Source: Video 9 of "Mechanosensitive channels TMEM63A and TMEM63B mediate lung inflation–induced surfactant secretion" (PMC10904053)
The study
The authors ask how alveolar epithelial cells sense lung inflation, using calcium imaging in mouse lungs and cultured cells, patch clamp and knockout mice. Alveolar type 2 (AT2) cells make and secrete surfactant.

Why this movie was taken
It is one of a pair (Videos 8 and 9) testing repetitive or constant stretch; from the order in the text this is probably constant stretch, but that is not certain. Primary AT2 cells, probably mouse (genotype not stated), grow on a fibronectin-coated elastic silicone membrane and are loaded with Fluo-4 (green, brighter when calcium rises). Apyrase, which breaks down extracellular ATP, is present (10 U/mL in the matching figure). A glass micropipette pierced into the membrane near a cell is moved 20 µm sideways to stretch the substrate. Single panel, widefield fluorescence, 100 ms exposures without intervals; label says 20x speed. No clock or scale bar.

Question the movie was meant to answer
With extracellular ATP being removed, does stretching the substrate change calcium in AT2 cells, and if so when and in which cells?

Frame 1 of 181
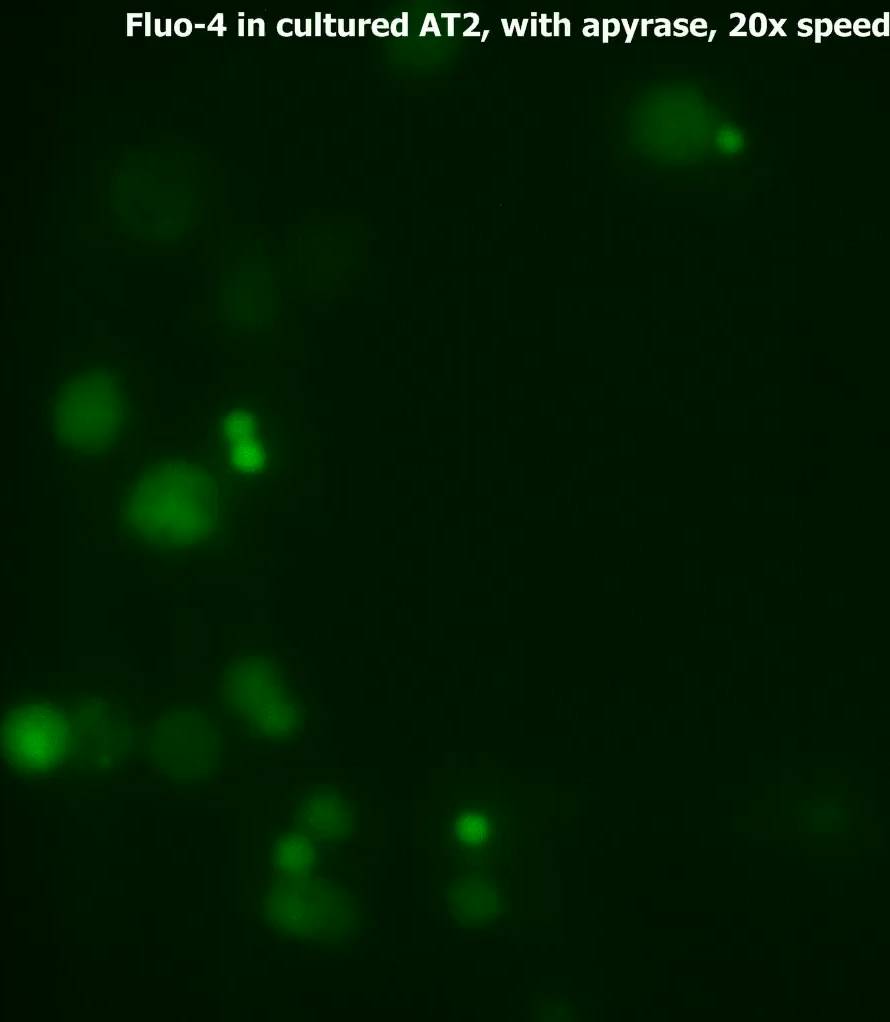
Alveolar type 2 cells package surfactant into lamellar bodies and secrete it onto the air-facing surface, and in other work lung inflation and a rise in cytosolic calcium both promote that secretion. Stretch could raise calcium directly, through mechanosensitive channels in the cell's own membrane, or indirectly, when stretched cells release ATP that activates purinergic receptors (such as P2Y2) and frees calcium from the endoplasmic reticulum. Apyrase degrades extracellular ATP, so a response that survives here would favour a direct route, although ATP acting very close to its release site could partly escape the enzyme. Because the cells adhere to fibronectin, moving the membrane should pull on them through their integrin attachments.

The cells appear to be at rest: most are rounded, singly or in small clusters, with dim, diffuse Fluo-4 signal. Their uneven brightness cannot be read as different calcium levels, since Fluo-4 is not ratiometric and dye loading, cell thickness and focus also set it. The small, bright round bodies beside larger cells are probably small or dying cells, or cell fragments, that hold concentrated dye. The pipette is not visible, and one frame cannot exclude spontaneous calcium activity, so each cell's own baseline is the reference for what follows.

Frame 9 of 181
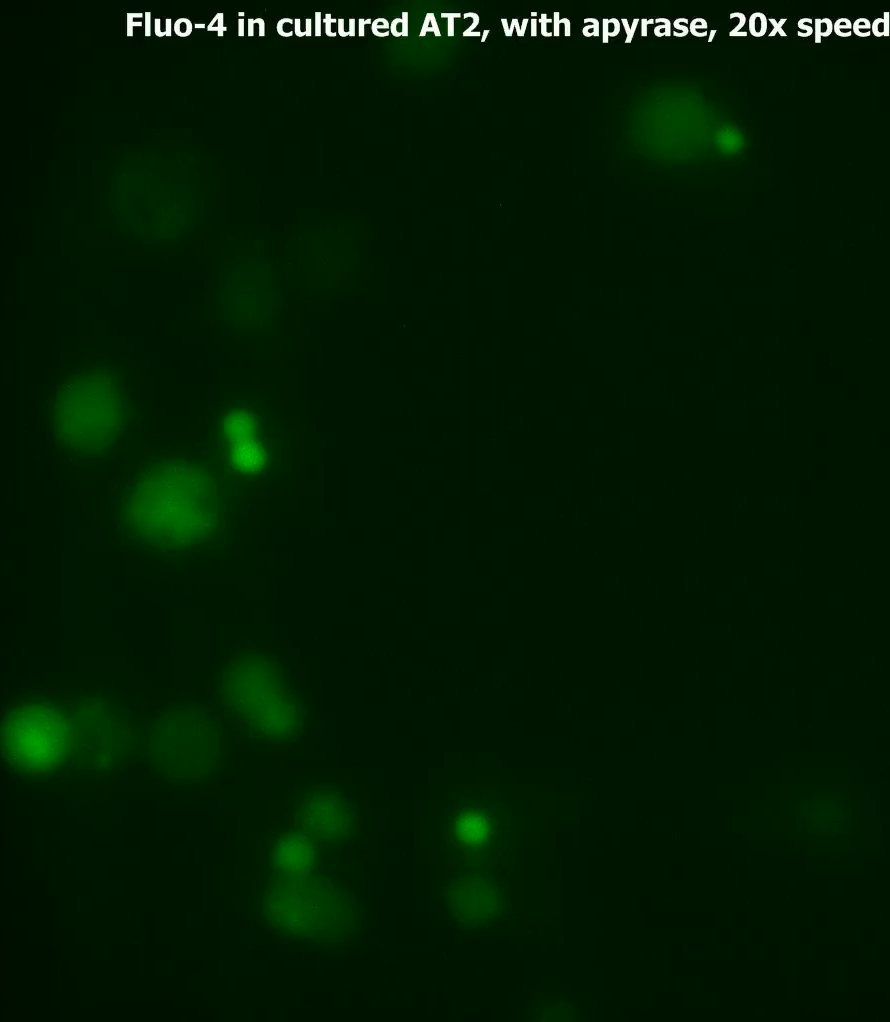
The AT2 cells hold a steady resting calcium level: Fluo-4 brightness in each cell stays within frame-to-frame flicker, and no cell shows a transient or a wave passing to its neighbours. The cells also keep their positions and spacing, so the membrane beneath them has probably not yet been pulled, although a strain too small or too far away to shift them cannot be excluded.

Steady fluorescence suggests that calcium entry and release are balanced by extrusion and by pumping back into stores. Apyrase may help keep the cells quiet by removing ATP they leak at rest, but without an untreated comparison this movie cannot show that. The interval is too short to rule out infrequent spontaneous transients. It does give each cell a stable baseline, with no obvious early bleaching or response to the excitation light, against which a stretch response can be judged.

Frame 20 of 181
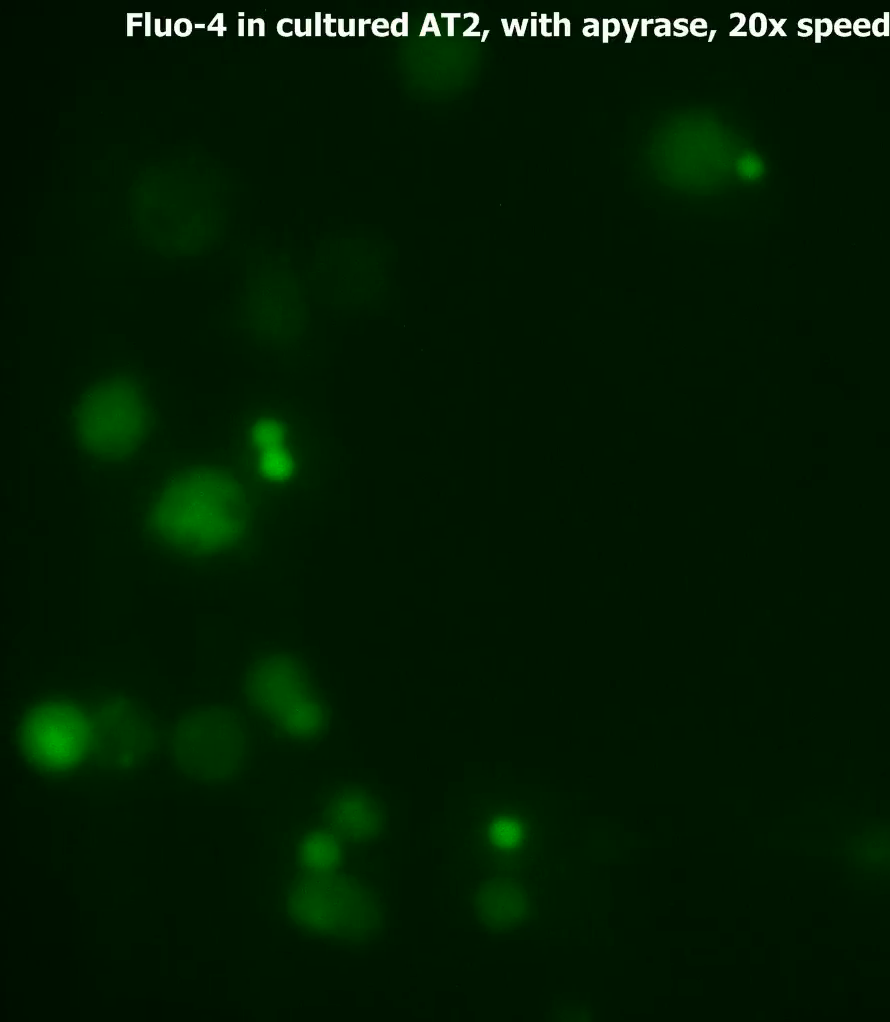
The stretch has now begun: the AT2 cells are carried along as the membrane is pulled beneath them, yet none shows a clear calcium rise. The cells stay put at first, creep slightly, then shift together over the last few frames, too abruptly and coherently for migration. The displacement is uneven: the faint cell toward the lower right moves farthest, widening its gap from the others, while upper cells draw closer to those below. This suggests local tension with compression across it, rather than simple translation, with the pull probably centred on that side. How much strain reaches each cell is unknown, especially in rounded cells with little visible spreading.

Fluo-4 stays near baseline, and slight changes in sharpness probably reflect focus. Mechanosensitive channels can open within milliseconds, but entry may need time to build or to recruit store release, so quiet cells this soon after the pull cannot exclude a delayed direct response.

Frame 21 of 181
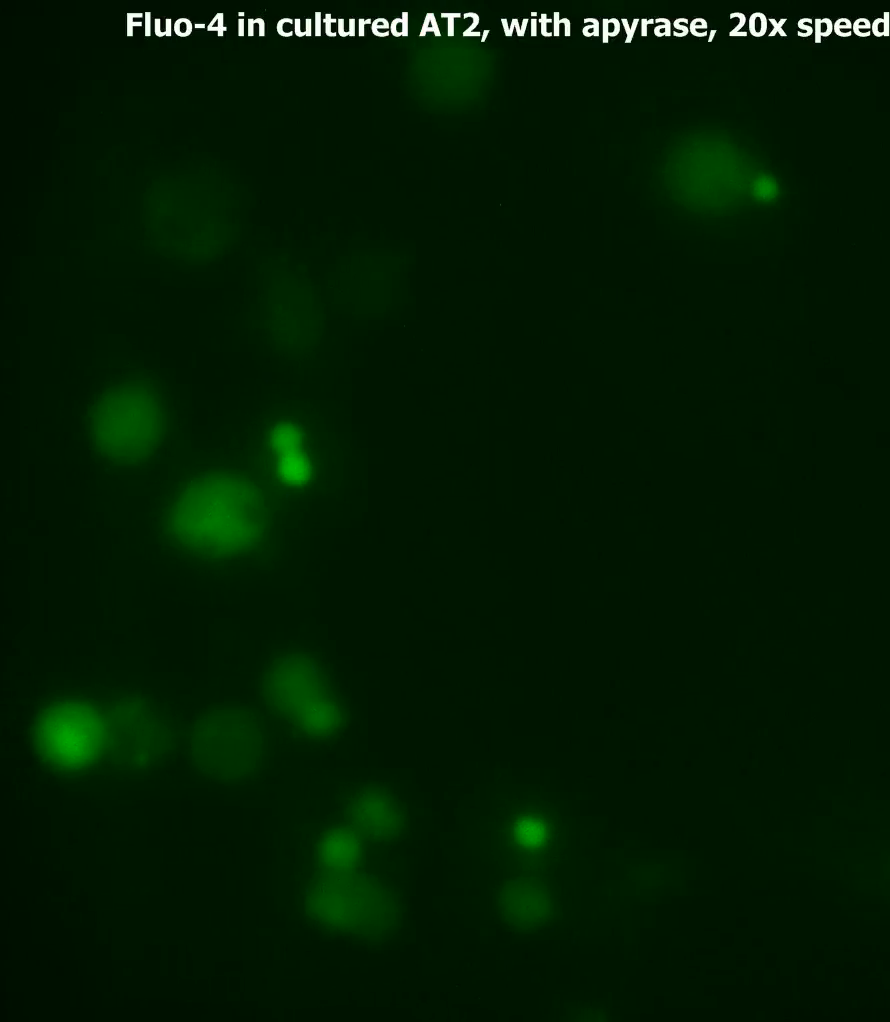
The membrane is still pulling on the AT2 cells, and cytosolic calcium has not visibly responded. All the cells are carried further, but by unequal amounts. Lower cells nearer the presumed pull site move almost twice as far as those at the far left, widening the spacing between them by a further 2-3%. Upper cells also descend toward the lower group. This supports tension along the pull with compression across it. The faint cell at the lower right is carried almost out of the field, while a second, blurred body emerges just beyond the lower-right pair.

The load is reaching at least some cells: the large, notched cell is now about 5% more elongated along the pull than at rest, and the rounded cell above it changes shape in the same sense, while a rounder, dimmer neighbour does not. Rounded cells with small adhesive footprints may feel less, with cortex and membrane folds absorbing some of the load.

Each cell's Fluo-4 signal stays close to its own baseline. Either the mechanosensitive pathway has not yet reached threshold, or calcium entry is still too small or local for whole-cell Fluo-4 to show. A delayed direct response therefore remains possible.

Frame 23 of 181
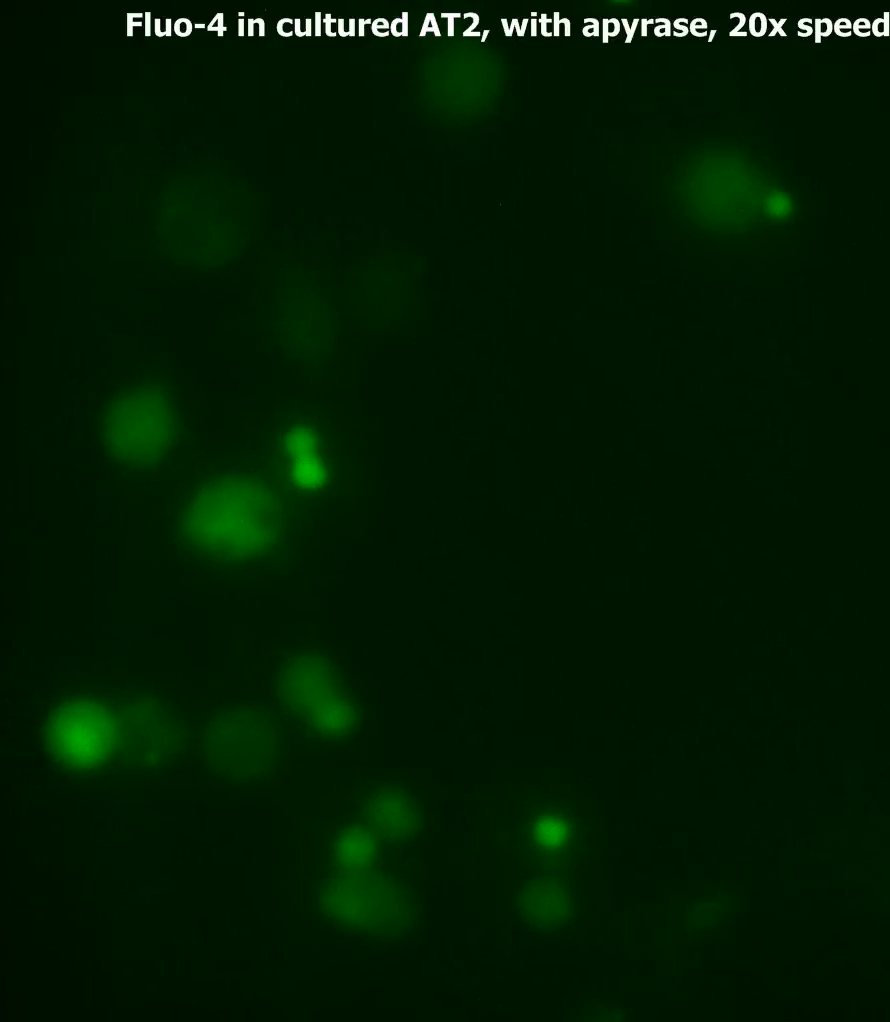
The membrane is still loading the AT2 cells, which are carried further together without a clear calcium rise. The strain is steeply graded. The blurred body that emerged beside the lower-right pair moves about three times as far as the pair, widening the gap between them by roughly a quarter to a third, whereas the spacing between that pair and the far-left cell grows by only about 2%. The greatest deformation is therefore probably between the pair and this body, which lies nearest the presumed pull site.

The body is becoming brighter and narrower. It is not the faint cell seen at rest, which has already been carried to the edge of the field. It may be the pipette tip, membrane deformed around it, or an out-of-focus cell close by, so its brightening cannot be read as calcium entry. The recognisable cells keep Fluo-4 near baseline, and the large cell keeps its slight elongation. If stretch acts directly, the cells under most strain would be expected to respond first, though adhesion and channel content could make individual thresholds differ.

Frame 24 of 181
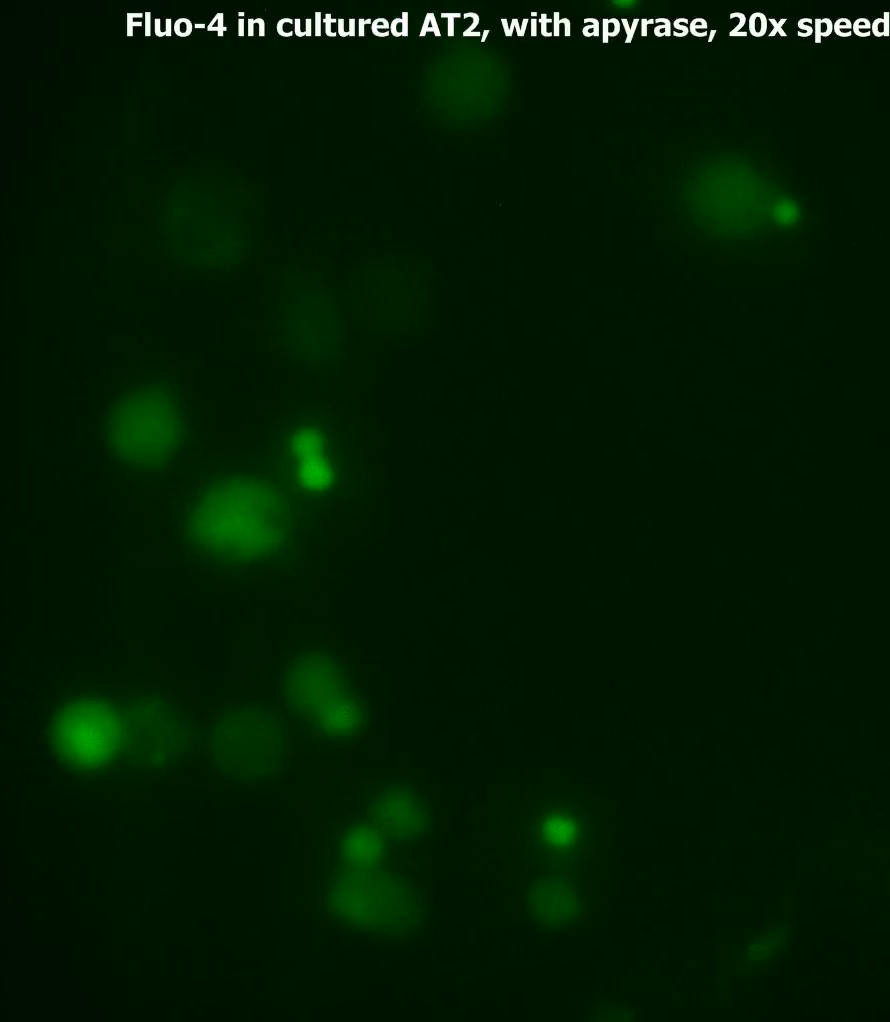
The membrane is now being pulled hardest near the presumed pipette site, but the AT2 cells still show no clear calcium rise. The body beyond the lower-right pair advances nearly a cell diameter in one frame, about eight times as far as the pair, and the gap between them widens by about a further third. The cells are slowing while that body keeps its pace, so it probably follows the pipette itself rather than riding passively on the membrane. It is now a narrow, brighter streak lying across its direction of travel, as expected for a pipette tip or a crease in the membrane coming into focus. Its brightness therefore does not report calcium.

Among the recognisable cells, the total strain is modest but real: the membrane beneath them has lengthened by about 4% along the pull and shortened by about 8% across it. The large cell is about 6% more elongated than at rest. Fluo-4 changes by only about 5%, upward in the far-left cell and downward at the upper right. These opposite shifts fit cells moving through focus or uneven illumination better than a shared calcium response. A response that needs longer to build is still possible.

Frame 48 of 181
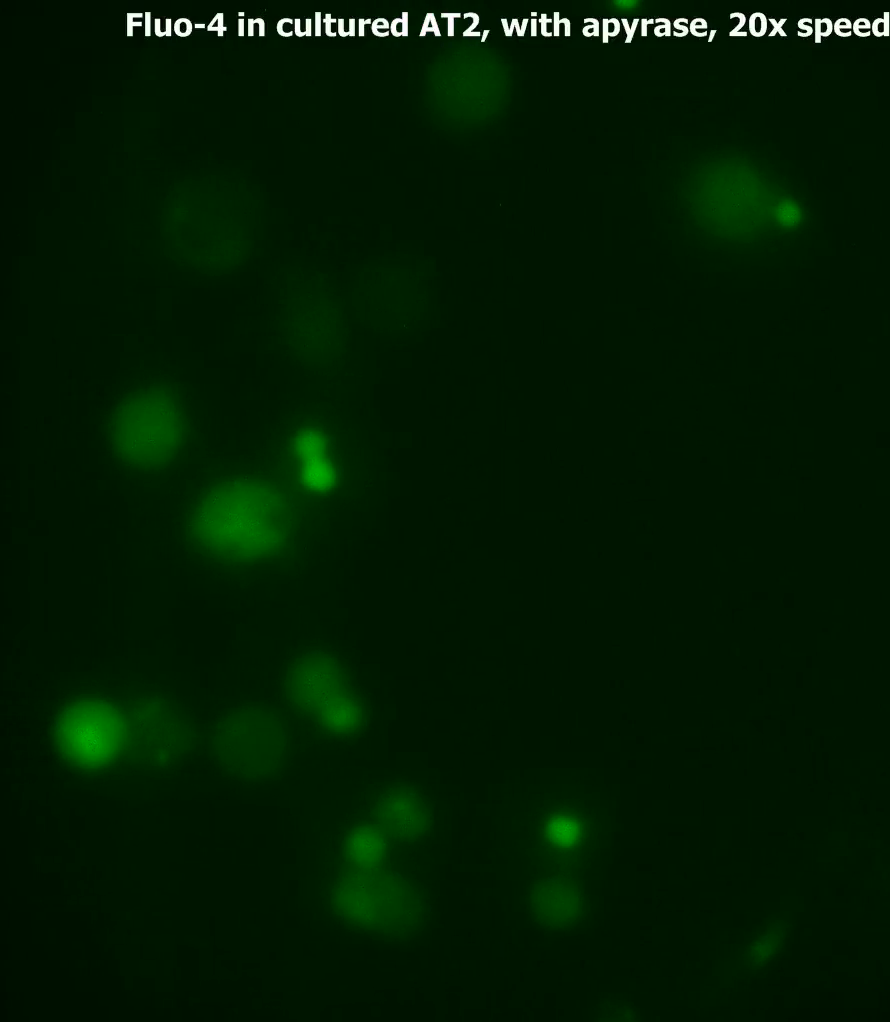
The AT2 cells are now being held under load rather than pulled further, and cytosolic calcium stays at rest. The widened gap beyond the lower-right pair persists without springing back. The whole group creeps on by only about 5% of the distance already moved, almost in parallel, adding little new strain. This sustained hold fits constant rather than repetitive stretch so far. The large cell stays elongated along the pull, so part of the load is still being borne by the cell body.

No cell shows a clear Fluo-4 transient or a wave passing to a neighbour. The narrow object near the presumed pipette site keeps its shape while nearly still, which rules out motion blur; it sharpens and brightens a little, consistent with focus, and it is probably not a cell. Many mechanosensitive channels, such as Piezo1, inactivate quickly, so a direct response might be expected near the onset of stretch, but none is apparent. With the membrane lengthened by about 4% but compressed by about 9% across the pull, its area under the cells has probably fallen slightly, so net membrane tension may be small. Otherwise too few channels opened, or any calcium entry was buffered and pumped away. The silence also fits apyrase blocking an ATP-dependent response, though slower store release remains possible.

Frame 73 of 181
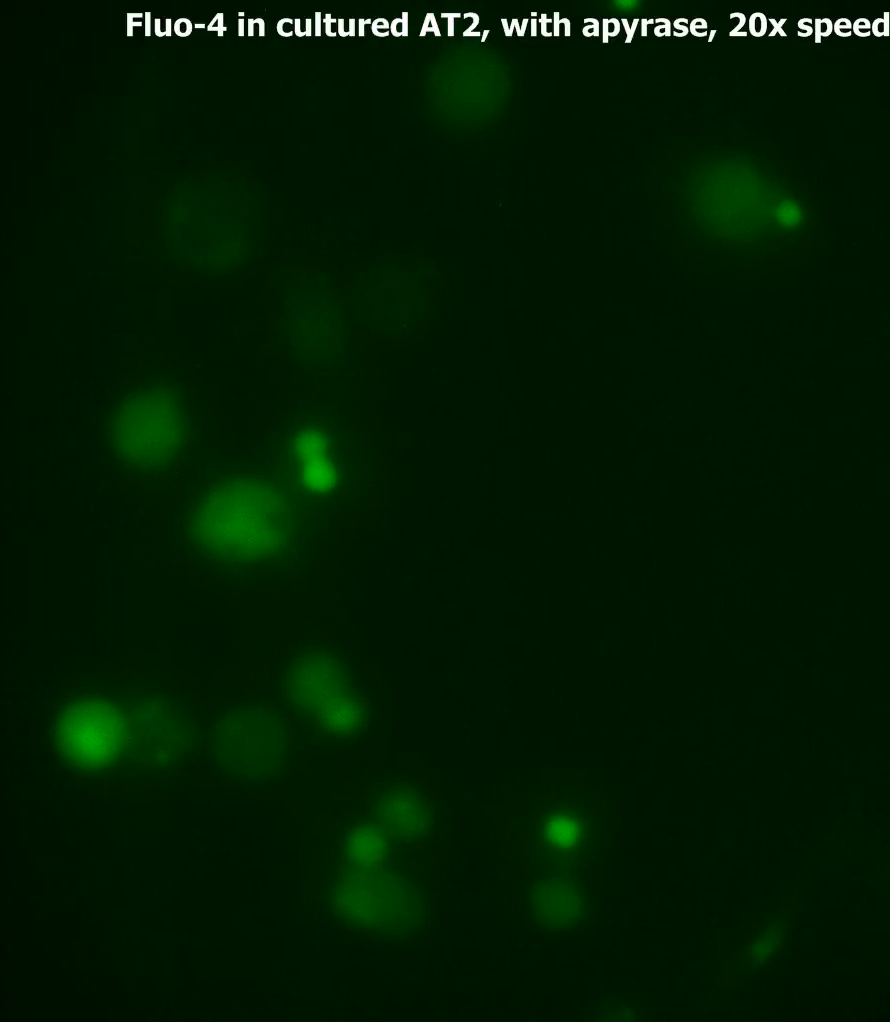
The AT2 cells stay under sustained load with calcium at rest. No cell shows a transient, a slow climb or a wave, and the group barely moves. The widened gap beyond the lower-right pair persists, so the membrane has not been released, again fitting a constant hold.

The wait weakens the idea of a delayed response: at 20x speed about half a minute has probably passed since the pull, whereas in other cells receptor-driven store release usually appears within seconds to tens of seconds. The narrow object near the presumed pipette site stays in place and no longer brightens, so its earlier brightening was more likely focus than a calcium signal. Whole-cell brightness in the better-resolved cells shifts by no more than a few percent over this interval, with no clear bleaching.

The cells retain their dye, which argues against gross membrane rupture. The silence fits apyrase removing an ATP signal, but strain too small or of the wrong kind, or cells unable to respond, would look the same without an untreated comparison.

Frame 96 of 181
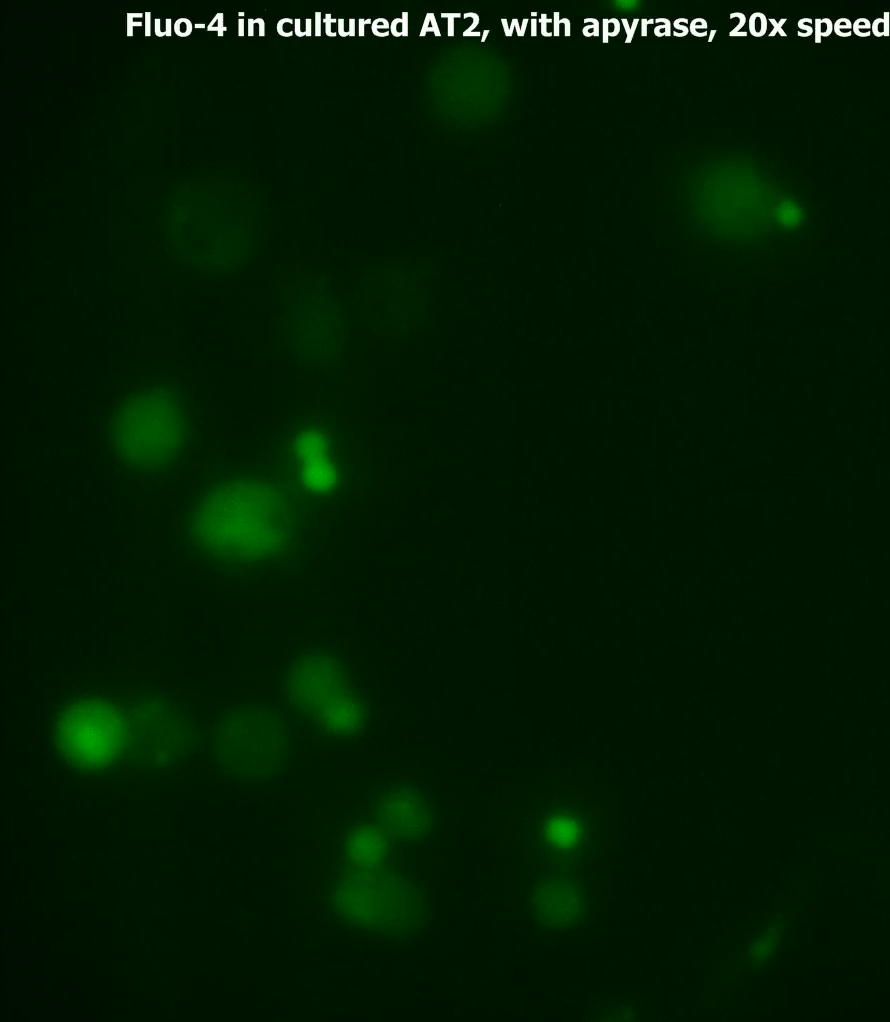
The AT2 cells did not visibly change over this interval. They stay in place under the held load, and each cell's Fluo-4 signal remains within a few percent, with no transient, slow climb or wave. The gap between the lower-right pair and the narrow object near the presumed pipette site is unchanged, and the large cell stays slightly elongated, so the membrane still has not been released, strengthening the reading of constant stretch.

The longer silence shows that sustained load alone is not driving a lasting calcium rise or oscillations that whole-cell Fluo-4 can detect; brief, local entry beneath the membrane could still escape it. In other work, strained AT1 cells release ATP that raises calcium in AT2 cells (PMC5979391). If AT2 cells depend mainly on such a signal, apyrase would be expected to leave them quiet, as here. Too little tension reaching the cells would give the same result, and nothing in this movie yet shows that they can still respond.

